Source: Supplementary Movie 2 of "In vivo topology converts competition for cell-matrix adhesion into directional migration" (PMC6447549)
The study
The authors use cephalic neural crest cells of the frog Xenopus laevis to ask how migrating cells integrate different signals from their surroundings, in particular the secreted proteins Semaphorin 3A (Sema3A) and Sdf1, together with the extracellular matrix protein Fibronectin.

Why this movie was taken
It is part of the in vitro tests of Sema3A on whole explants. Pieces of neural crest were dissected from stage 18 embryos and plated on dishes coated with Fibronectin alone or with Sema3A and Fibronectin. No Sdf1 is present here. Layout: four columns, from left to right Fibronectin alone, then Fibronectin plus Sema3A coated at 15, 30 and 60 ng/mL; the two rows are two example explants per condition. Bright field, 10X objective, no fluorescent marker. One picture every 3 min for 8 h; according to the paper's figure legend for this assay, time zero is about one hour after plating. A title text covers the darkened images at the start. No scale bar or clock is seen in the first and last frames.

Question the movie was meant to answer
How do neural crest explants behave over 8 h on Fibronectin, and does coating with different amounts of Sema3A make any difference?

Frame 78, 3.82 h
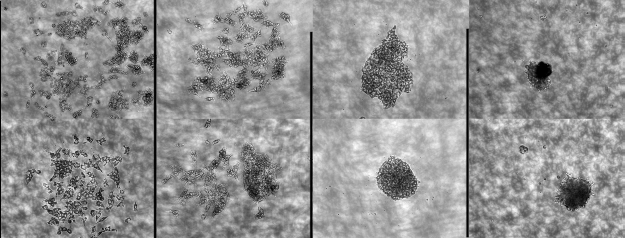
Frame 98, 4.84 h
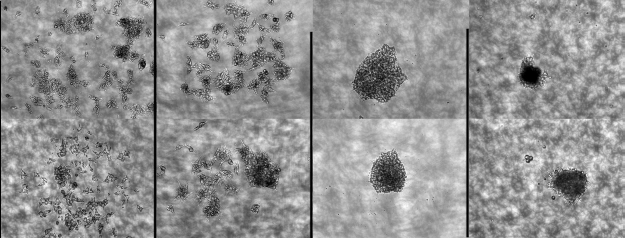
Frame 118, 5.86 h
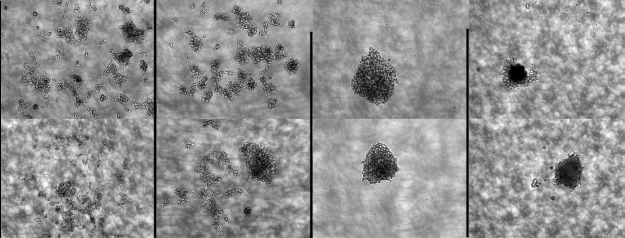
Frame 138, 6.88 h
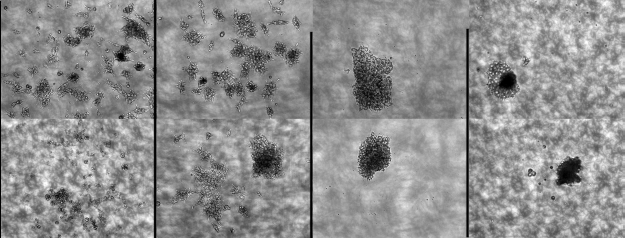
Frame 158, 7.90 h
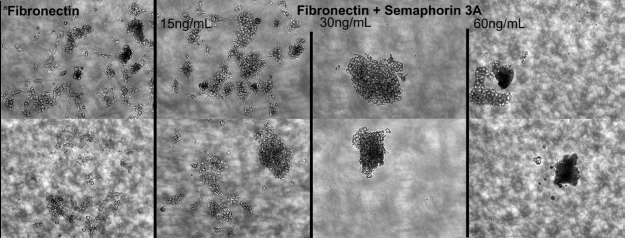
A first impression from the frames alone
A mid-recording compaction phase followed by late re-spreading at about the same clock time across doses. Frames: between about 3.5 and 5.9 h the 30 ng/mL groups compact, the 15 ng/mL lobe rounds up and islands on Fibronectin and 15 ng/mL condense. Between about 5.6 and 7.3 h the upper 60 ng/mL group puts out its apron, the upper 30 ng/mL group broadens again, its partner shows pale corners, and the cohesive 15 ng/mL lobe later lengthens and lightens. A simple dose-dependent delay would predict staggered times. Inference: the release may follow time since dissection or plating, such as a cell-intrinsic maturation of adhesion or Sema3A sensitivity, loss of coating activity, or a shared culture change such as temperature or medium. The lower 60 ng/mL mass does not join in.

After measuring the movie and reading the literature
A few semaphorin-held explants shrink, then re-spread
Three of twelve frog neural crest explants on Sema3A-coated dishes, in two movies, shrank and then spread again, but at different times, so a shared clock across doses is not established.

The proposal was that neural crest explants at all Sema3A doses compact in mid-recording and are released at about the same time. The test that would decide it, separating cell age from coating age and dish conditions, cannot be run on these movies, and chance coincidence was not tested.

What is seen is narrower. Over Movies 2 and 3, 3 of 12 Sema3A explants shrink or thicken and then regain at least 20% of their area. The clearest, upper 30 ng/mL in Movie 2, falls by about 41% to a minimum at 5.7 h and regains about 30%; it darkens, then lightens, so a sheet is thickening and thinning. The cohesive 15 ng/mL lobe turns at about 6.5 h. The third, in Movie 3, turns earlier, at 4.2-4.8 h.

In Movie 2, 4 of 6 explants bend upward between 5.7 and 6.5 h, one by only 9%. The upper 60 ng/mL explant is among them but never compacts, and its area minimum and strictest threshold do not agree with the fitted bend. The lower 60 ng/mL explant puts out no apron, although its area rises 20% after 6.9 h. Compaction begins at 1.3 and 2.9 h in the two 30 ng/mL explants, so its start is not shared.

In Movie 3, two of six explants show late lobes or protrusions by eye, none has a measured bend at 5.7-6.5 h, and one 30 ng/mL explant remains a tight ball. In Movie 4, with Sema3F, two of four explants rise late, which favours a timed release, but one loses its apron from view and the clock is uncertain.

The source paper plots part of this. The 30 ng/mL median is flat from 3 to 7 h and higher at 8 h, and the 60 ng/mL mean steepens after about 5 h. No population dip is seen, but the authors outline peripheral cells, which could hide compaction. I found no discussion of re-spreading in the passages read.

The most economical explanation (inference, about 55%) is that weakened adhesion leaves explants near the balance between sticking to the dish and to one another, so a few retract and escape at variable times. Reduced adhesion and rescue by Mn2+ are shown in the paper; their role in these turns is untested. An age-dependent release remains possible.

Plating same-stage explants on coatings of different age, and different stages on fresh coating, would decide. What is left as new is a modest detail: occasional shrinkage followed by re-spreading in individual explants.

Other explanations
1. Time-dependent release (cell maturation, lost response, cell-laid matrix, or coating decay). For: four Movie 2 bends at 5.7-6.5 h; visible late protrusions in 2 of 6 Movie 3 explants; two late rises in Movie 4; plotted 30 ng/mL median flat from 3 to 7 h, higher at 8 h; 60 ng/mL mean steepens after about 5 h. Against: 4 of 6 Movie 3 explants show no clear late release; Movie 3 lower 15 turns at 4.2-4.8 h by area; lower 60 in Movie 2 has no apron. Cell and coating age run together. About 28%.

2. Shared culture change (temperature, medium). For: closeness of bends within Movie 2. Against: no frame or background step at that time. No temperature record was found in the passages read. A detrended background correlation hinted that the 15/30 and 60 panels vary separately, but first differences did not confirm it. About 10%.

3. Focus, segmentation or splice artefact. Rejected for upper 30. For upper 60 the apron is plain by eye, though its strictest mask fails. Possible for the 9% change in lower 30 and the small changes in Movies 3 and 4. About 7% for the set as a whole.

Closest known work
PMC6447549 (source, opened) is nearest: same assay; it plots a plateau and late gain for Sema3A populations. Left as new: single-explant shrinkage followed by re-spreading, seen in 3 of 12 explants.

PMC8714065 (Piezo1 with semaphorins, opened in part): nearest other paper; same 60 ng/mL coating and stage 18 explants, images at 0, 4 and 8 h, controls unable to disperse. No late release was found in the passages read; its figures were not viewed.

PMC4552721 (cadherin switch, opened in part): possible maturation of cohesion; no Sema3A and no matching timing in the passages read.

PMC12442610, PMC11908352 (active wetting; abstracts only): same general physical idea, other cells, no repellent.

PMC4786774 (cadherin-11 and fibronectin adhesion; abstract only): candidate mechanism only.

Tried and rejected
Area curves for Fibronectin and upper 15 ng/mL: rejected for refocusing, title overlay and panel-edge losses. Session sharing from background light: correlation blocks (15/30 panels 0.21-0.39, the 60 pair 0.34) were not supported by first differences and are not used. Movie 3 upper 15: mask failed while thin, judged by eye; Movie 3 upper 60 overlaps the title, judged by eye. Movie 4 right column: masks spoiled by shading. My earlier statement that Movie 4 shows only a small late rise in one explant was too strong; it is corrected above.

